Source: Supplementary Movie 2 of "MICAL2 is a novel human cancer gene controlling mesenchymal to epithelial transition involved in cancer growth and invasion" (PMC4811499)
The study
MICAL proteins oxidise actin and act on actin filaments. The authors measure MICAL2 in human tumours, deplete it by RNA interference in cultured cancer cells, and test cell shape, growth, adhesion, migration and invasion.

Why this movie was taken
It belongs to a random 2D migration (chemokinesis) assay on 786-O human clear cell renal carcinoma cells, plated sparsely in medium with 10% FBS, with no gradient. From the file order, it most likely shows KD14, a clone made with three plasmids targeting MICAL2; the other movie shows control cells. The file has no caption or label, so this is not certain. Transmitted-light time-lapse with a 20x phase objective, one greyscale panel, no fluorescent marker. The assay ran 15 h in a 5% CO2 chamber; the movie has 73 frames, but its frame interval and exact span are not stated. No clock or scale bar is visible in the frames checked.

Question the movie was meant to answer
How do these cells move, and what are their shape and protrusions like over time?

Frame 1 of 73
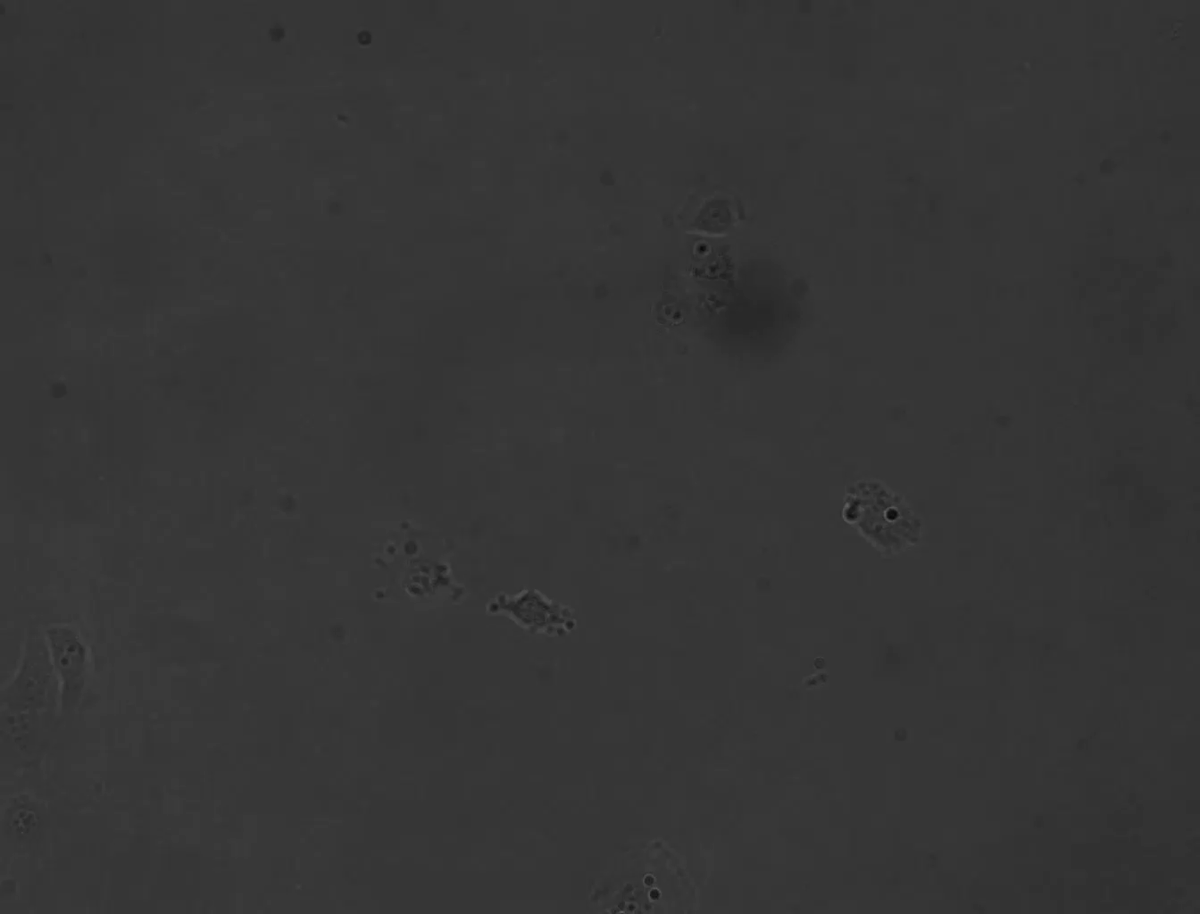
These are 786-O renal carcinoma cells, plated sparsely in serum with no gradient, so each must set its own direction. In such cells, actin normally polymerises at the front to push out a thin lamellipodium, integrin adhesions grip the substrate, and myosin pulls the rear along. MICAL2 oxidises actin and so promotes filament disassembly; other work also links it to SRF/MRTF transcription, which supplies cytoskeletal and adhesion genes (PMC8024553). The paper's supplement names one movie as control and one as KD14, and the other file matches its description of polarised controls, so this is very probably the MICAL2-depleted clone. The movie asks whether cells lacking it can still polarise, protrude and travel.

At the start the population is mixed. Two cells lie flat side by side, sharing a long border; one is elongated, with dark bodies in its nuclear region that are probably nucleoli. Another spreads a thin, fan-like margin away from a body full of round inclusions, perhaps vacuoles or lipid droplets, which this clear cell tumour line can store. Others are compact and granular with knobbly edges, and could be poorly spread, blebbing or dying. One granular cell is ringed by separate dark knobs, which may be the tips of a lamella too thin to see. In the upper cluster, a small rounded region with nucleolus-like spots is probably the nucleus of another very thin cell. No cell shows an obvious long leading lamella and trailing tail, but motility can only be judged from later frames.

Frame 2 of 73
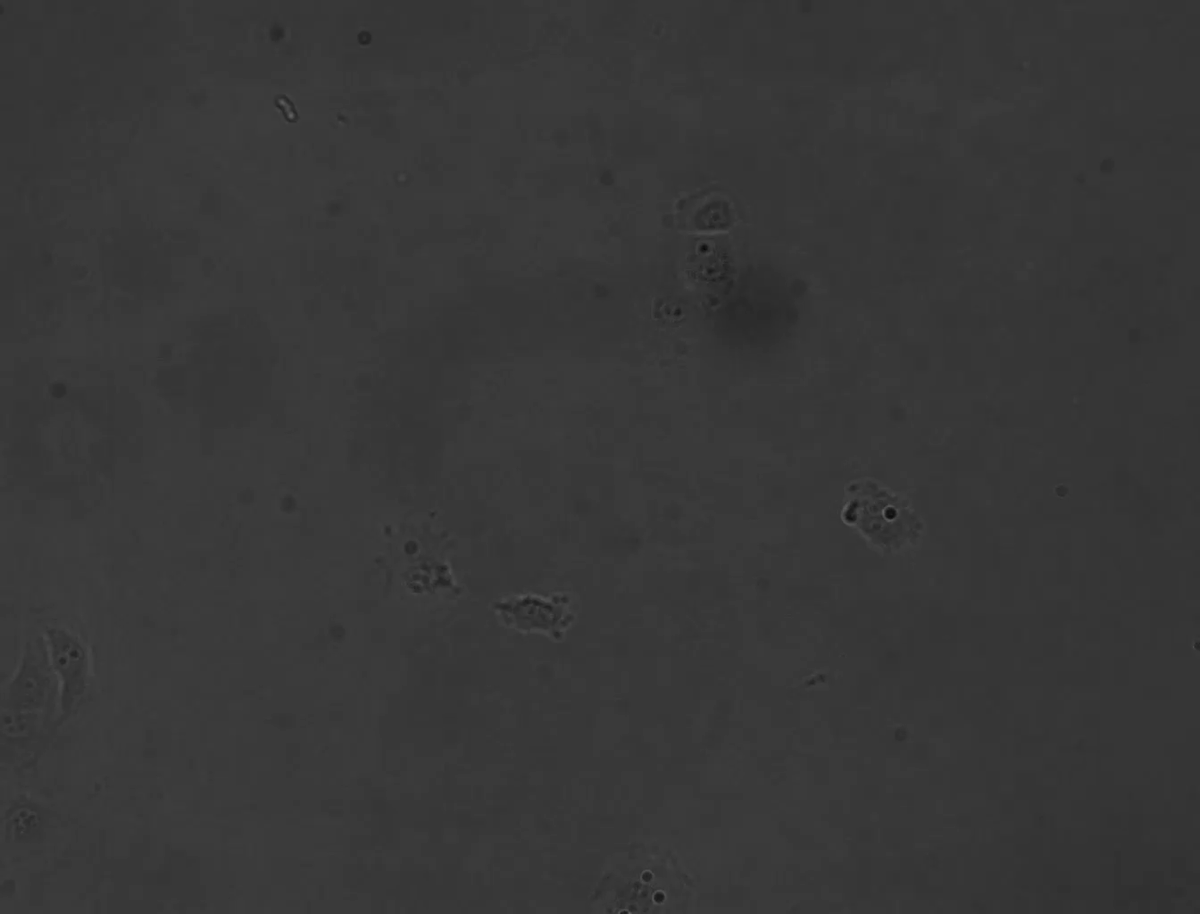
The cells are remodelling their edges without yet travelling: protrusion and retraction roughly balance, so every body stays almost where it was. The compact granular cell near the one ringed by knobs shows this best. Its own knobs have been rearranged, one end has drawn into a taper and several small lobes now project from the other. That argues against an inert remnant, though a dying cell can also bleb. If the movie spans the full 15 h, frames are about 12.5 minutes apart. Blebs in other cells usually grow and retract within a minute or two, so these lobes may be new ones rather than the same ones moved.

In the upper cluster, the top cell has a clearer thin margin on the side away from its neighbour, probably actin-driven spreading into free space. The paired cells keep their shared border, and the bottom cell's inclusions have shifted apart inside a nearly stationary body. One interval cannot show whether migration is impaired.

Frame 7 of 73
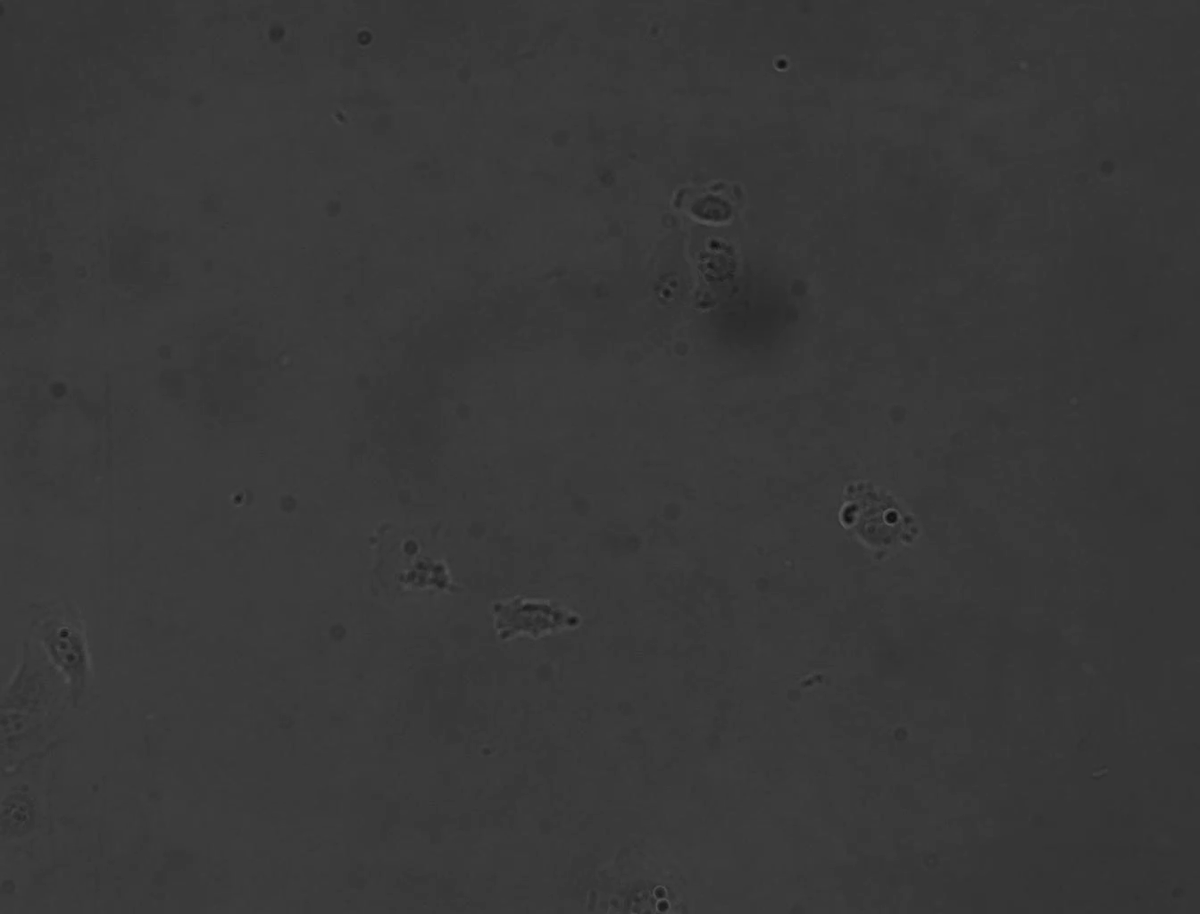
The cells keep extending and withdrawing their edges without committing to a front, so they remodel actively but travel little. The compact granular cell reverses its shape: its tapered end becomes blunt and lobed while the opposite end draws into a point, yet its body stays put. That suggests competing protrusions rather than stable polarity. The isolated cell with the large round inclusions likewise changes its knobs in place.

In the upper cluster, the top cell builds thick, dark lobes along its free margin, probably ruffles folding back where the edge adheres poorly, although blebs remain possible. Its body shifts slightly outward and a gap widens between it and the cell below, which becomes more compact. The thin cell beside them shows faint margin lines around its nucleus, and that nucleus moves a short way along the cluster.

The granular cell ringed by knobs now shows a faint thin margin around its granules, so it is probably a spread cell with a very thin lamella. In the paper's control movie, cells at this stage each carry a broad, curved lamellipodium ahead of the body. The lack of one here fits MICAL2 loss, although two small fields cannot establish the cause.

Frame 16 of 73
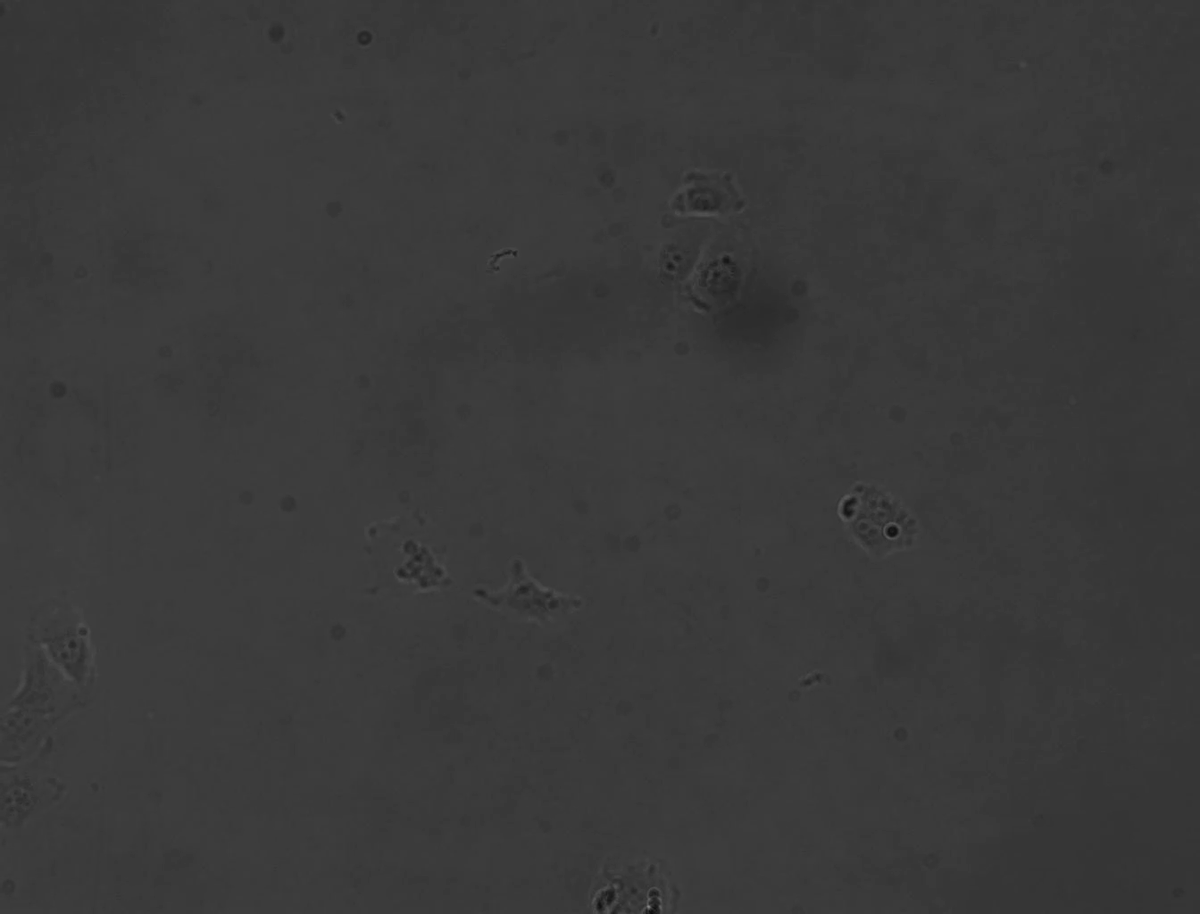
The cells shift toward spreading and adhesion, but gain little ground. The compact granular cell keeps its blunt outline for about the first half of the interval, then opens fairly quickly into a three-armed shape. One arm appears first on its upper side and another then extends toward the neighbouring granular cell, while the opposite tip stays nearly fixed. Its body flattens and shifts only slightly, as expected if several attached arms pull against each other. Such remodelling makes a dying cell less likely.

The top cell of the cluster replaces its thick lobes with a broader, flatter margin that favours ruffles over blebs, and it edges outward with a straight rear. The cell below widens, exposing a rounded nuclear region. The nucleus of the thin cell beside it, marked by clear nucleoli, moves closer to the top cell, by less than its own diameter.

The neighbouring granular cell gains a clearer, knobby lamella, which supports reading it as living and very thin. The isolated inclusion-rich cell smooths its edge without moving.

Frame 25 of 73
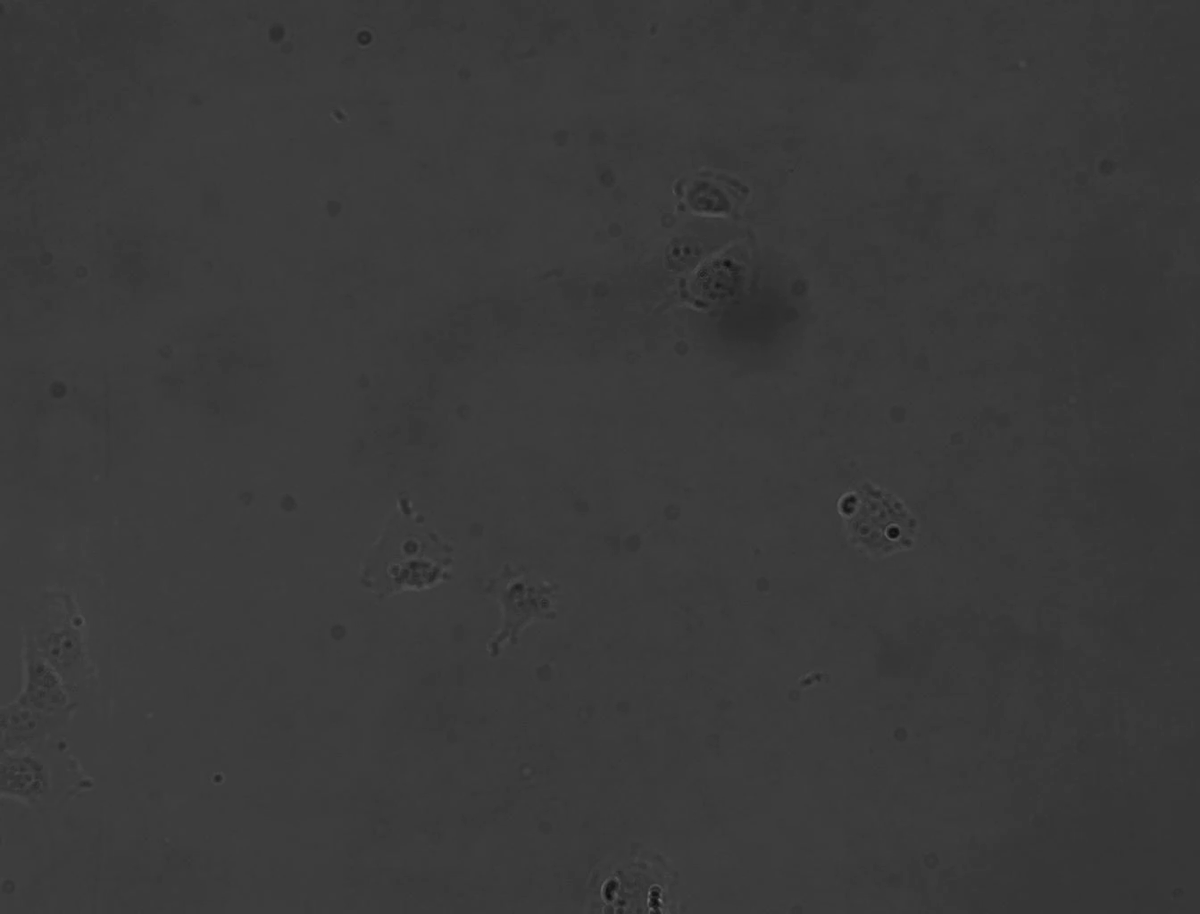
The cells gain adhesion and spread area more than distance. The neighbouring granular cell shows this most clearly: its thin lamella already reaches a knobby tip early in the interval, then withdraws and rebuilds that tip while staying broadly triangular, confirming a living, spread cell. The slower change is inside. Its heaped granules flatten, over the second half of the interval, into a band along the smooth edge opposite that tip, so the cell body is probably being drawn out as this edge comes under tension.

Its partner holds three arms, then sends a new process out from its lower side while the lateral arms shorten. The body barely shifts, so this taper is not a tail left by forward travel; probably, protrusive actin and adhesion are redistributed without a lasting front.

In the upper cluster, the top cell keeps ruffling along its curved free margin. Below it, the two neighbours' shared border tilts and the thin cell's nucleus edges toward the top cell. At the left edge, the lowest cell does advance modestly, extending a pointed front into free space as its nuclear region follows. The inclusion-rich cell stays put, so motility differs between cells.

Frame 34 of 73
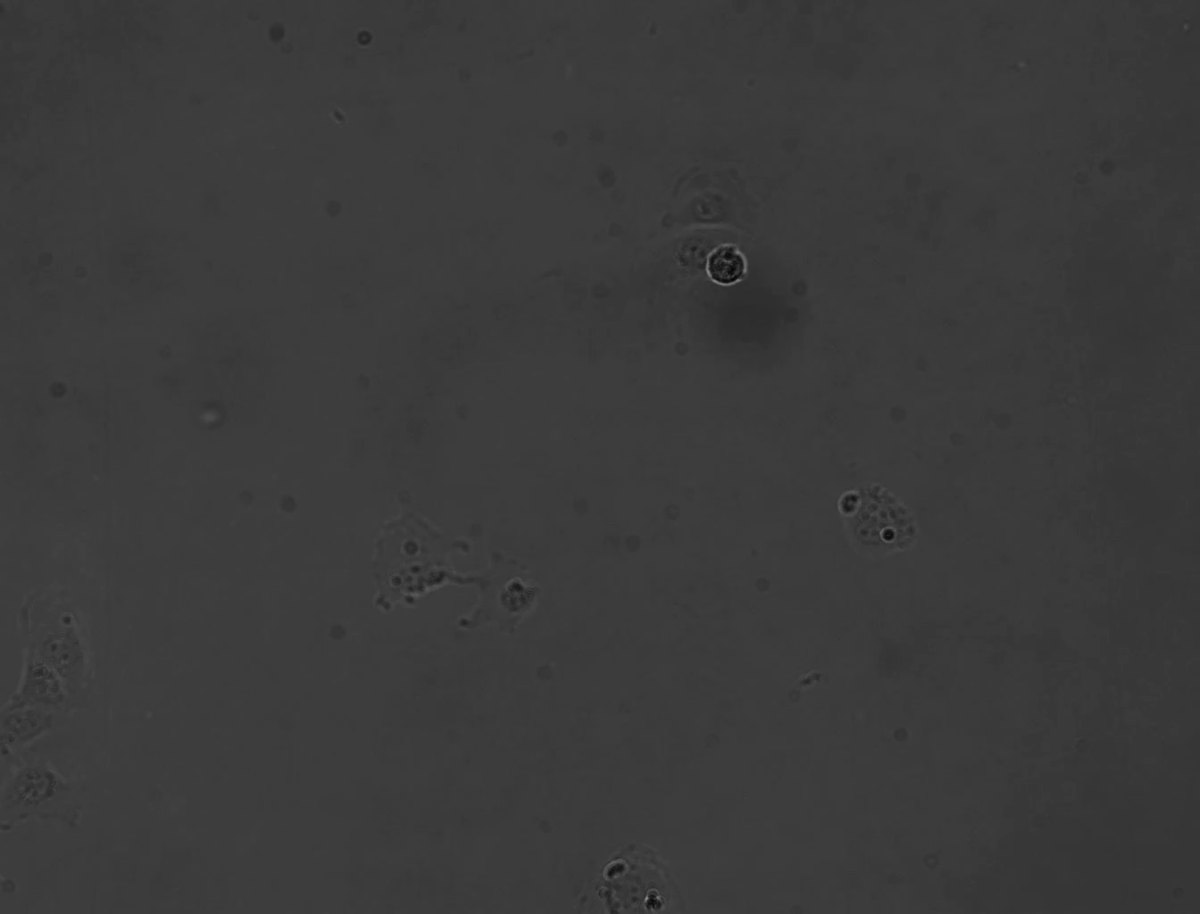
The lower cell of the upper cluster gives up its spread shape and rounds into a compact, phase-bright sphere, most likely entering mitosis. It stays flat for most of the interval, narrowing into a wedge, then rounds abruptly near the end. In other adherent cells, mitotic rounding combines loosened integrin adhesions, cortical actomyosin tension and osmotic pressure. Its smooth outline fits this, but detachment or early death remains possible until it divides or respreads. The top cell flattens into a thinner, wider margin, while its body slips slightly back toward the cluster.

The triangular cell replaces its narrow tip with a broad, ragged margin and extends a long, dark arm to its granular neighbour; they appear to touch, though a junction cannot be resolved. That neighbour withdraws its lower taper, briefly compacts, then spreads a thin margin and side arm again, its body barely moving. At the left edge, the lowest cell broadens its pointed front and separates from those above, with little further advance. The isolated inclusion-rich cell stays put.

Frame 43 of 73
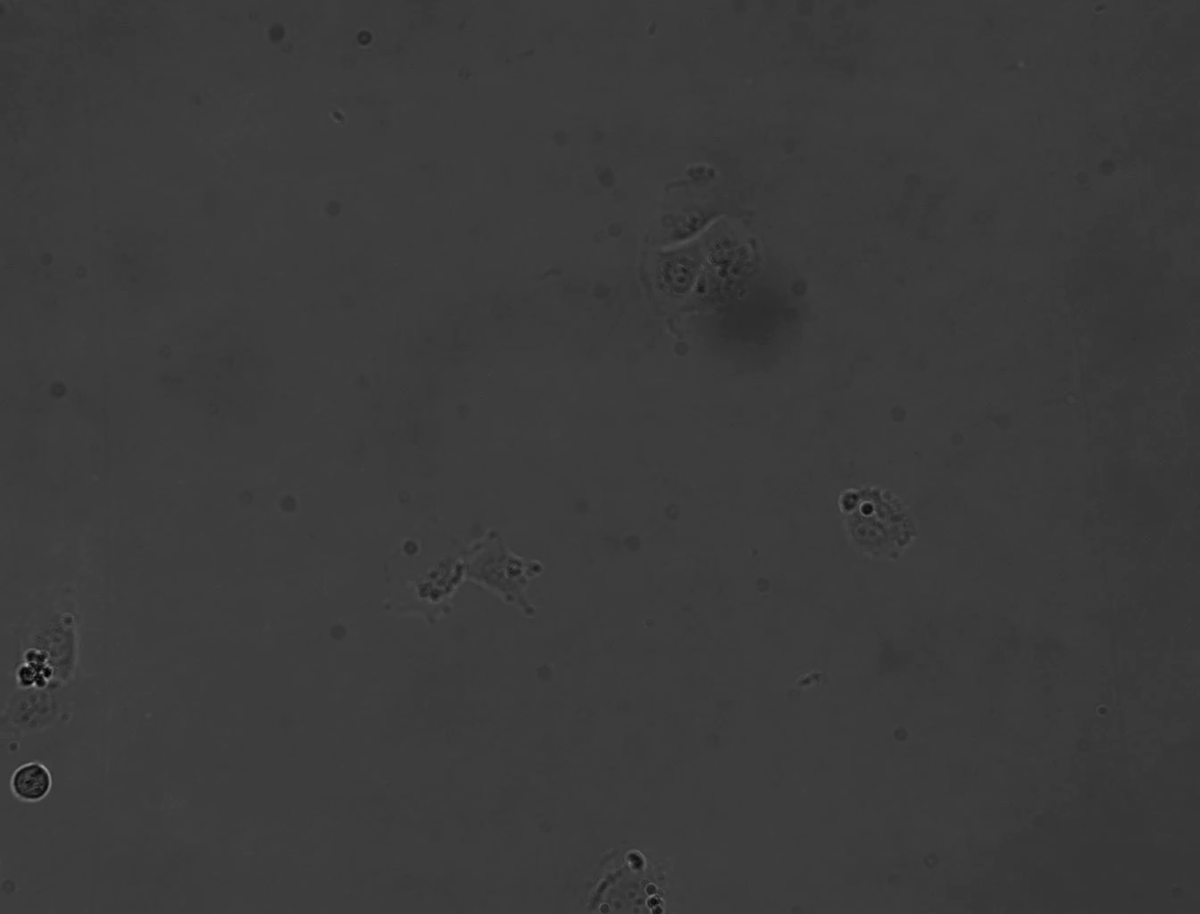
The rounded cell in the upper cluster divides, confirming mitosis. It blebs and pinches almost at once into two compact daughters, which flatten within a few frames and spread against their neighbours. Exactly which flat outline is which daughter is hard to trace. The depleted cells, if these are such, can therefore complete at least one cytokinesis and re-adhere.

At the left edge, the lowest cell pulls in from its flat, pointed shape and rounds up, first covered in small blebs and then smooth. This is probably another mitotic entry, as its cortex tightens, but it has not divided. Above it, a cell squeezed into a narrow wedge collapses abruptly near the end into a cluster of dark round blebs. Apoptosis or a blebbing stage of rounding could explain this; later respreading or division would decide.

The triangular cell loses its connecting arm and much of its lamella. Its granular neighbour narrows into a spindle, then spreads again toward it until they touch. The isolated inclusion-rich cell stays put.

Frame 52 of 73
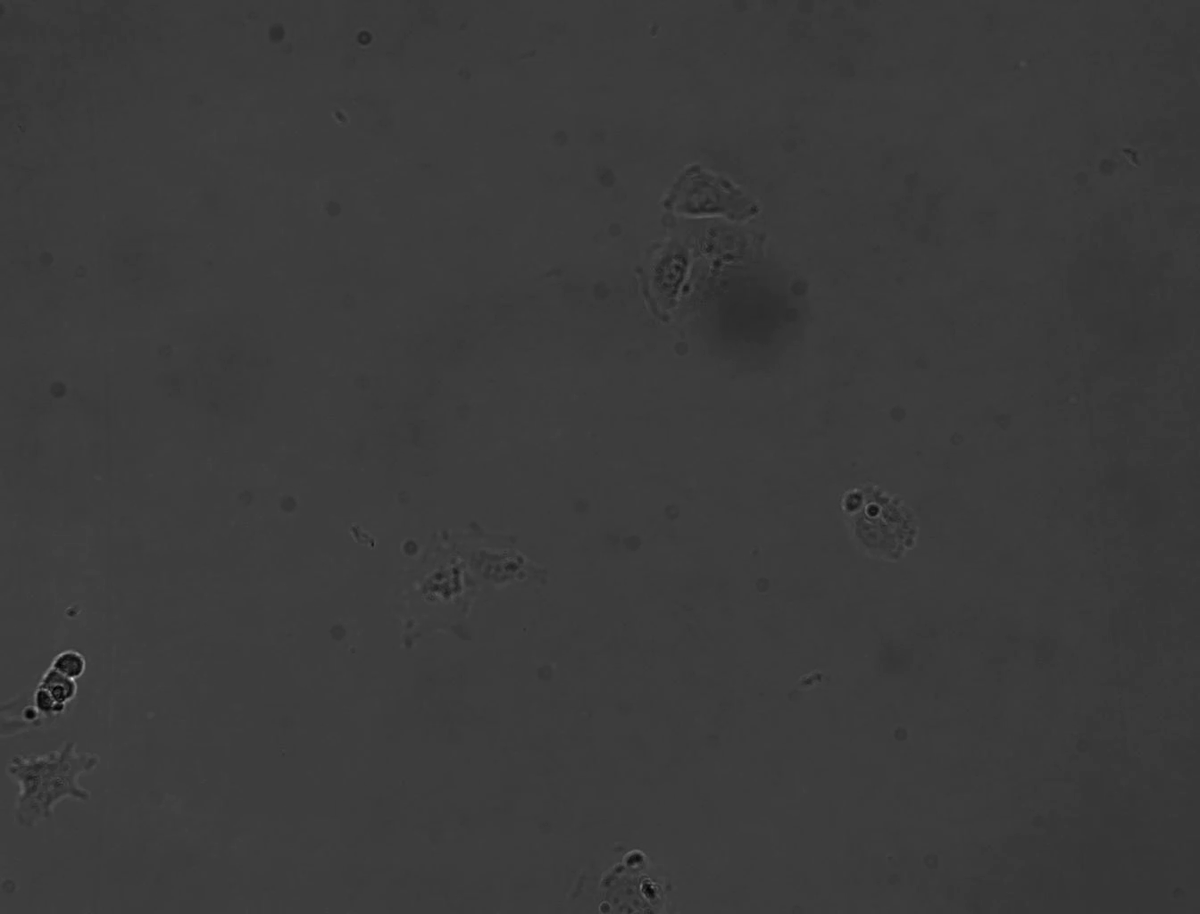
The lowest left-edge cell completes division, confirming the mitotic entry. It stays round, becomes briefly irregular, then splits into two compact daughters that stay round for a few frames. They flatten one after the other: the first spreads while its sister is still a sphere, and the sister goes flat against it within two more frames. Together they form a many-pointed star as they rebuild adhesions and protrusive actin.

Above, the dark blebbed cluster never respreads and breaks into a few separate bodies, which now favours apoptosis. The spread cell beside it rounds abruptly, blebs and becomes one large smooth sphere, then cleaves into two similar smaller ones. This is very probably a third division, although the attached dark bodies partly obscure it. Mitotic release from the substrate is thus a major source of shape change here.

In the upper cluster, the top cell pulls clear of its neighbours, gaining pointed corners and a straight rear, while the lower left cell narrows. The central pair spread thin margins in contact with each other, and the inclusion-rich cell still stays put.

